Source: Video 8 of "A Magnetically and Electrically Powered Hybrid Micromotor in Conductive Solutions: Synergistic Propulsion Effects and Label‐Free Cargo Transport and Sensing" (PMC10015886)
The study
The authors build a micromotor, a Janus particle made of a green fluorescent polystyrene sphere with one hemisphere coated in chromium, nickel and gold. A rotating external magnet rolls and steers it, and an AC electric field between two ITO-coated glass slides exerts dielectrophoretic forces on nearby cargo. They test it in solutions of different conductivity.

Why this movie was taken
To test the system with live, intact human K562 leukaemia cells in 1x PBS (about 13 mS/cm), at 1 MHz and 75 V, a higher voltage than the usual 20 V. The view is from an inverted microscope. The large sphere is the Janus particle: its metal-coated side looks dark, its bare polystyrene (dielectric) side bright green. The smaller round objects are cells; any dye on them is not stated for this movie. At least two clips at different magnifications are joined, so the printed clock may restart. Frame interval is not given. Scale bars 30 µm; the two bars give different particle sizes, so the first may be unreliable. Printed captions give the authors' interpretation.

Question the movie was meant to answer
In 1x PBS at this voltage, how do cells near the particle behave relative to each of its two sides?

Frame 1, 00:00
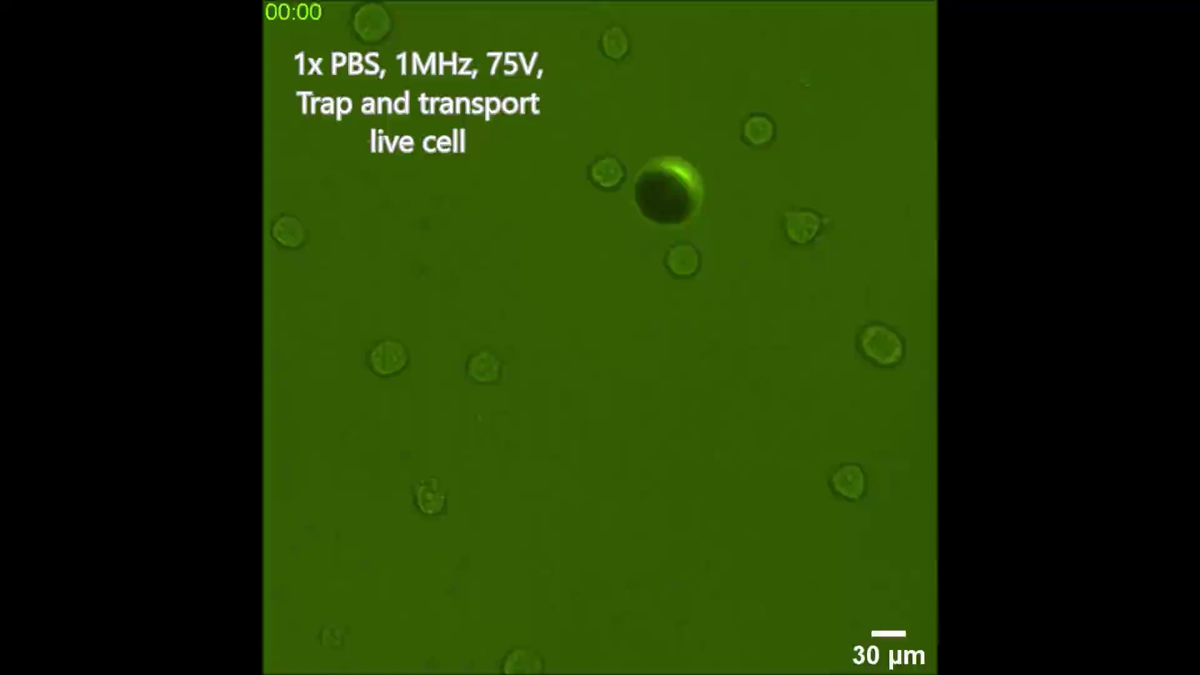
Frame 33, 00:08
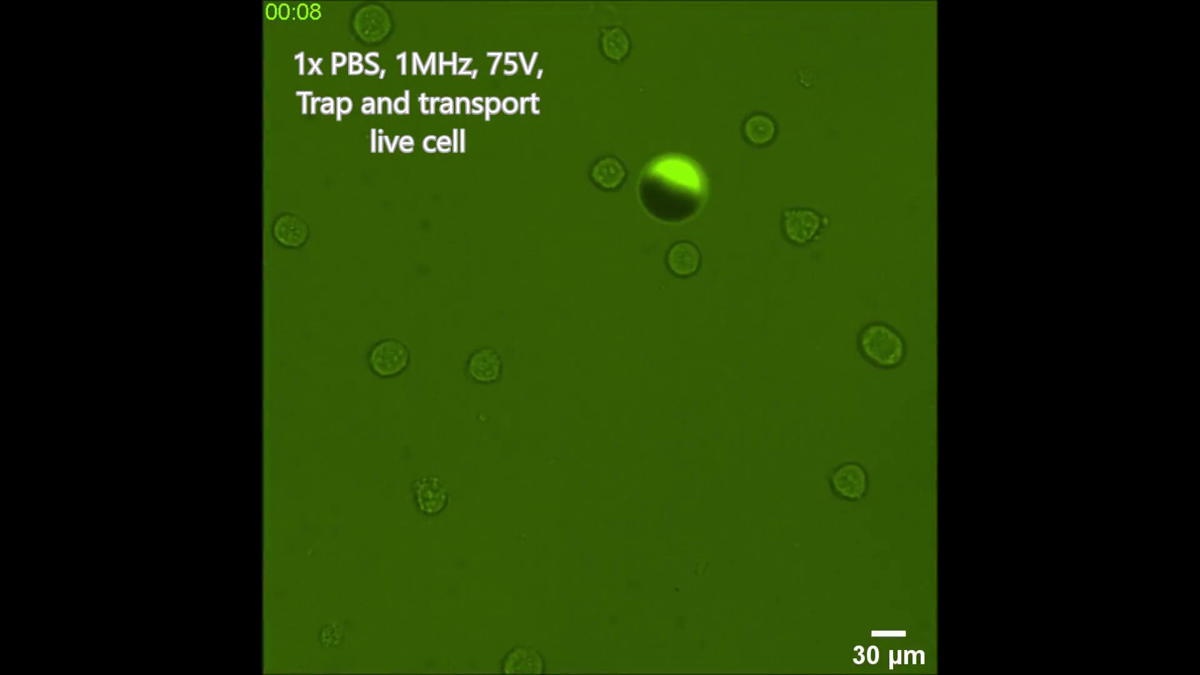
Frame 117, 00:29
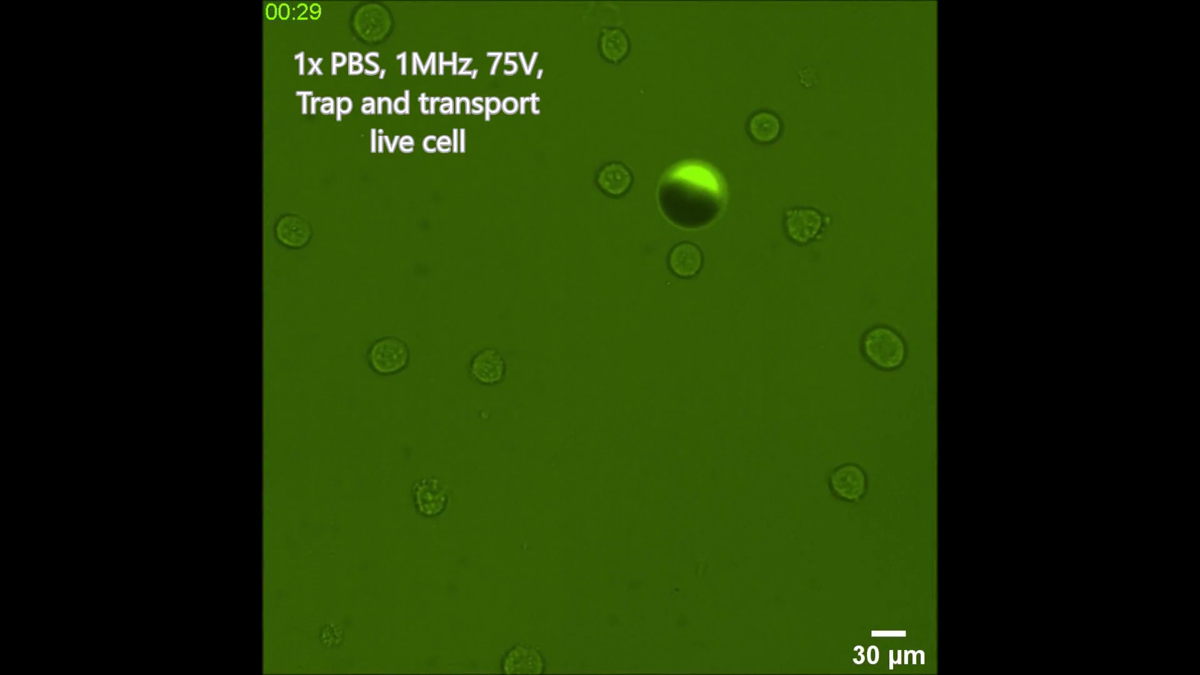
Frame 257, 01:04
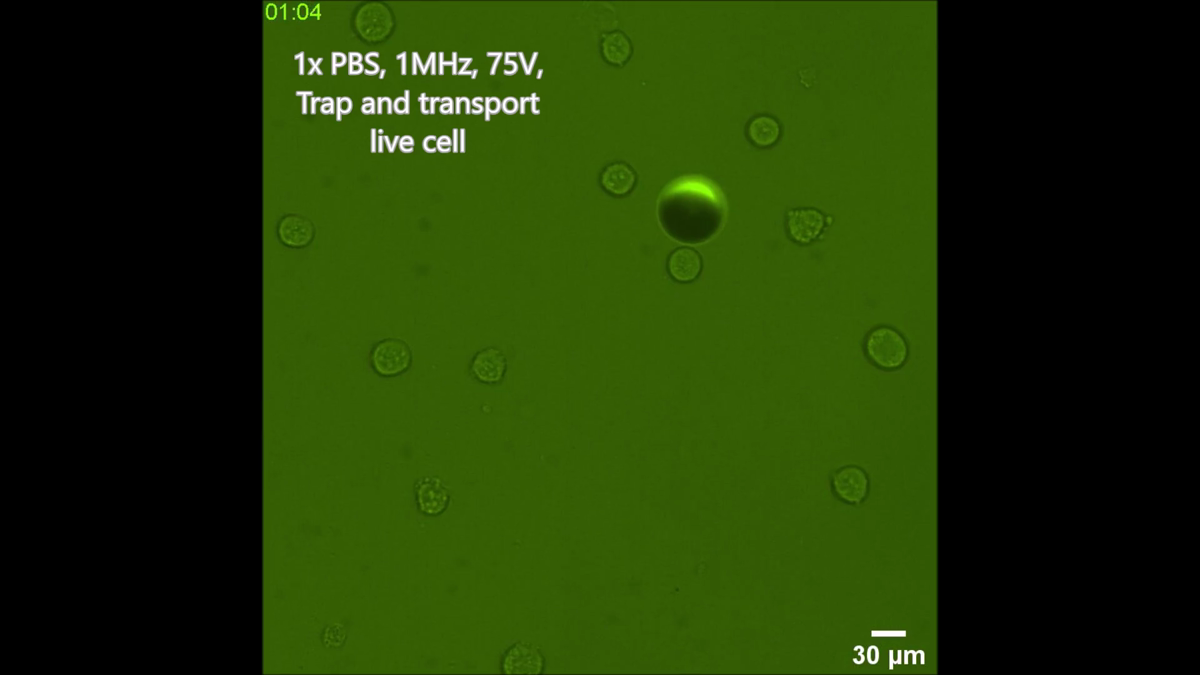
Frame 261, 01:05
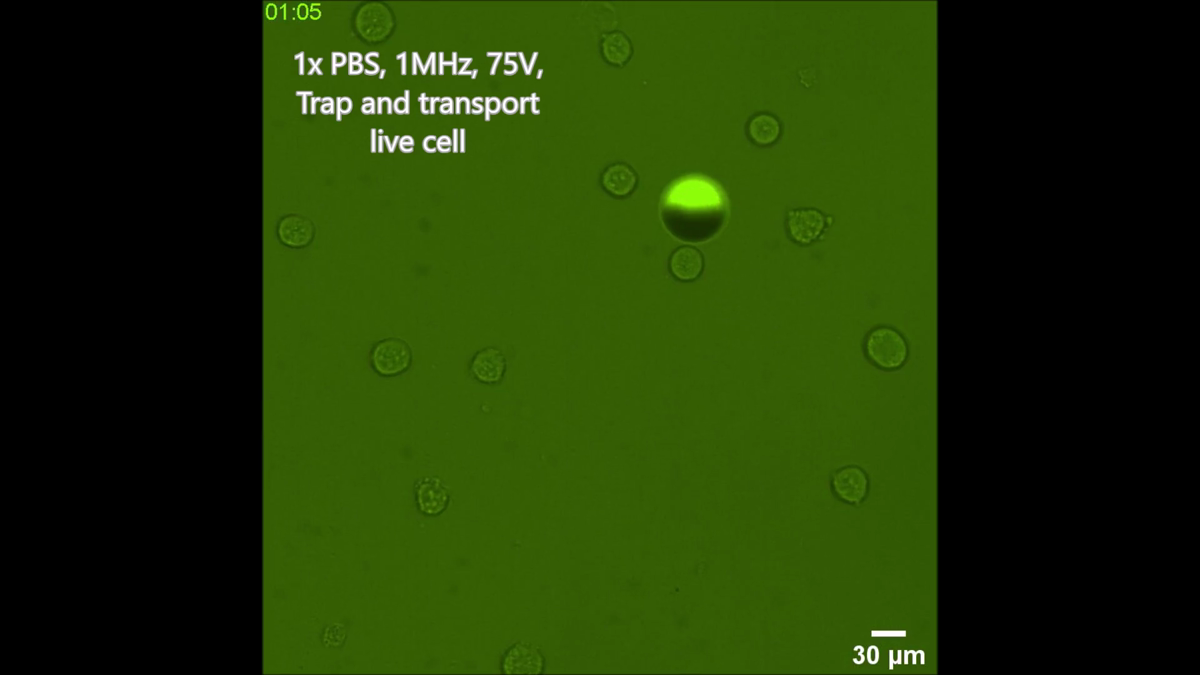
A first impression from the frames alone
Expected strong heating is not visible, so the field reaching the cells may be far below the nominal value or only briefly on. Seen: no bubbles, no sustained sweeping convection, and no general swelling or lysis appear, and distant cells barely move. Established: resistive heating scales with conductivity times field squared, so 75 V heats about 14 times more than 20 V in the same medium. In a thin layer between ideal heat-sinking plates the peak rise is about conductivity x Vrms squared / (8 x thermal conductivity). With 1.3 S/m and 0.6 W/m/K, 75 V peak-to-peak fully across the liquid would predict a rise of well over 100 K if sustained. Inference: most of the voltage may drop in the ITO, leads or amplifier, or the field may be pulsed. That could explain why trapping is modest and repulsion is hard to see, and it bears on cell viability.

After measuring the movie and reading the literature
The stated 75 volts probably never reached the cells
No voltage, current or temperature was measured, but in the one movie of cells in full-strength salt buffer labelled "75 V" the cells show no visible heat damage while the field is on, and the published chamber size implies that 75 V really across the liquid would need about 18 amperes, so the cells most likely received far less.

The decisive measurements, voltage and current at the chamber and liquid temperature, are not in the movie or the paper. What follows is a constraint, not a measurement of field.

The first reader noticed an absence: leukaemia cells in full-strength saline, captioned 75 V at 1 MHz, show no sign of heating. The absence is seen. While the Janus particle stays in place, 8 of 10 tracked cells move 3 micrometres or less in about 82 s; later, those the particle passes move up to 22. Ten of 11 tracked objects keep their area within 9%, and the other sits near a mask edge. Two cells in the third clip change by 1-3%. No bubbles or sweeping flow appear.

The suggestion that the field is only briefly on fails for clip 1. An aligned particle shows about half green. In 0 of 136 sampled frames before switch-off is it nearly all dark or all green, against 16 of 50 in the captioned no-field stretch. For rolling alone the difference is weaker: p=0.117 with captioned frames, 0.015 with later ones.

The stronger suggestion, that the liquid receives far less than 75 V, rests on the published geometry. A 9 mm chamber with a 120 um gap, filled with 13 mS/cm saline, has a resistance of 1.45 ohm. A sustained 75 V peak-to-peak would need 18 A and 485 W. I put far-below-nominal voltage at about 0.8. Where the rest is lost is untested; series resistance is not reported.

Cell motion does not settle it. Observed speeds are far below a simple estimate at 75 V, but also below the estimate at 2.1 V. Adhesion, which the authors report with electrode burning at such fields, probably contributes. Adhesion would not remove heat. In Video 7, at 20 V and 100 kHz in dilute medium, 2 of 3 distant objects swing upright after field-on, but Video 8 never films field-on, so this is a contrast, not a control.

A wider idea, that supply loading explains the paper's 6 mS/cm limit, was tested and not favoured. Computed voltage tracks Fig 2C at rho -0.94, conductivity alone at 0.97, frequency is poorly explained, and the 1x PBS placement depends on the assumed resistance. The authors' screening explanation stands as a rival.

No figure shows this experiment; viability under field is plotted only at or below 20 V. Joule heating in comparable chambers is known (PMC11548454). What remains is a useful caution: the captioned 75 V should not be read as the field dose these cells survived.

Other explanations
1. Adhesion pins cells. Stated in the paper, and favoured by cell speeds below even the 2.1 Vpp estimate. Explains stillness, and the 1 of 1 cell pair that stays flat in clip 3; does not remove heat or the 18 A requirement. Likely contributor (0.6); sole cause 0.1.
2. Field only briefly on. Against: 0 of 136 extreme orientations over about 135 s, then 16 of 50 after switch-off. <0.1 for clip 1. Sub-second gating not excluded by 1 s sampling; clip 3 cannot be judged, as orientation there is not diagnostic (0.42-0.86; magnet often still).
3. Double-layer screening of the JP metal (authors' explanation of weak effects above 6 mS/cm). Can weaken trapping, cannot reduce bulk heating. Not excluded for the JP's behaviour.
4. Full sustained field with very good cooling: needs 485 W; <0.03.
5. Moderate heating of 5-10 K, unseen. Compatible with the images; 10 K under ideal cooling still means about 17 Vpp, not 75.
6. Mislabelled field state. Clip 1's switch-off caption (frame 553) matches the start of full flips at about 545-570; clips 2 and 3 unverified.

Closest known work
Nearest opened: PMC11548454 (passages), measured and modelled Joule heating in a DEP chamber with an ITO lid and citing rises up to 100 C at 1 S/m. Same: heating limits DEP in conductive liquid. Differs: interdigitated electrodes, 10 Vpp, no Janus particle, no inference of missing voltage.
PMC6908616 (opened, passages): heating in a DEP device at 30 Vpp with amplifier output monitored; dielectric loss, not a shorted salt chamber.
PMC10015886 (source, opened): 75 V trapping, adsorption, electrode burning.
PMC10971919: abstract opening only.
Searches for voltage lost to source or ITO in conductive chambers found no direct match. What is left as new: only the application to this chamber; the voltage-divider principle is textbook.

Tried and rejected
First tracking used wrong coordinates, discarded. First blob detector gave no output. First green fraction included black borders, redone. JP oscillation and cell speed as absolute voltmeters: rejected (unknown magnetic torque; speeds below even the 2.1 Vpp estimate). Brief field: rejected for clip 1. Oxide loss as sole cause: rejected (60 of 75 V would remain). Loading as the proven cause of Fig 2C: not supported over conductivity alone. Video 7 area loss as osmotic shrinkage: rejected; 2 of 2 lobed objects turn into compact or stacked discs while the 1 round cell hardly changes. Video 7 versus Video 8 as proof of a weak field: dropped, since frequency, medium and adhesion differ and no field-on moment is filmed in Video 8.

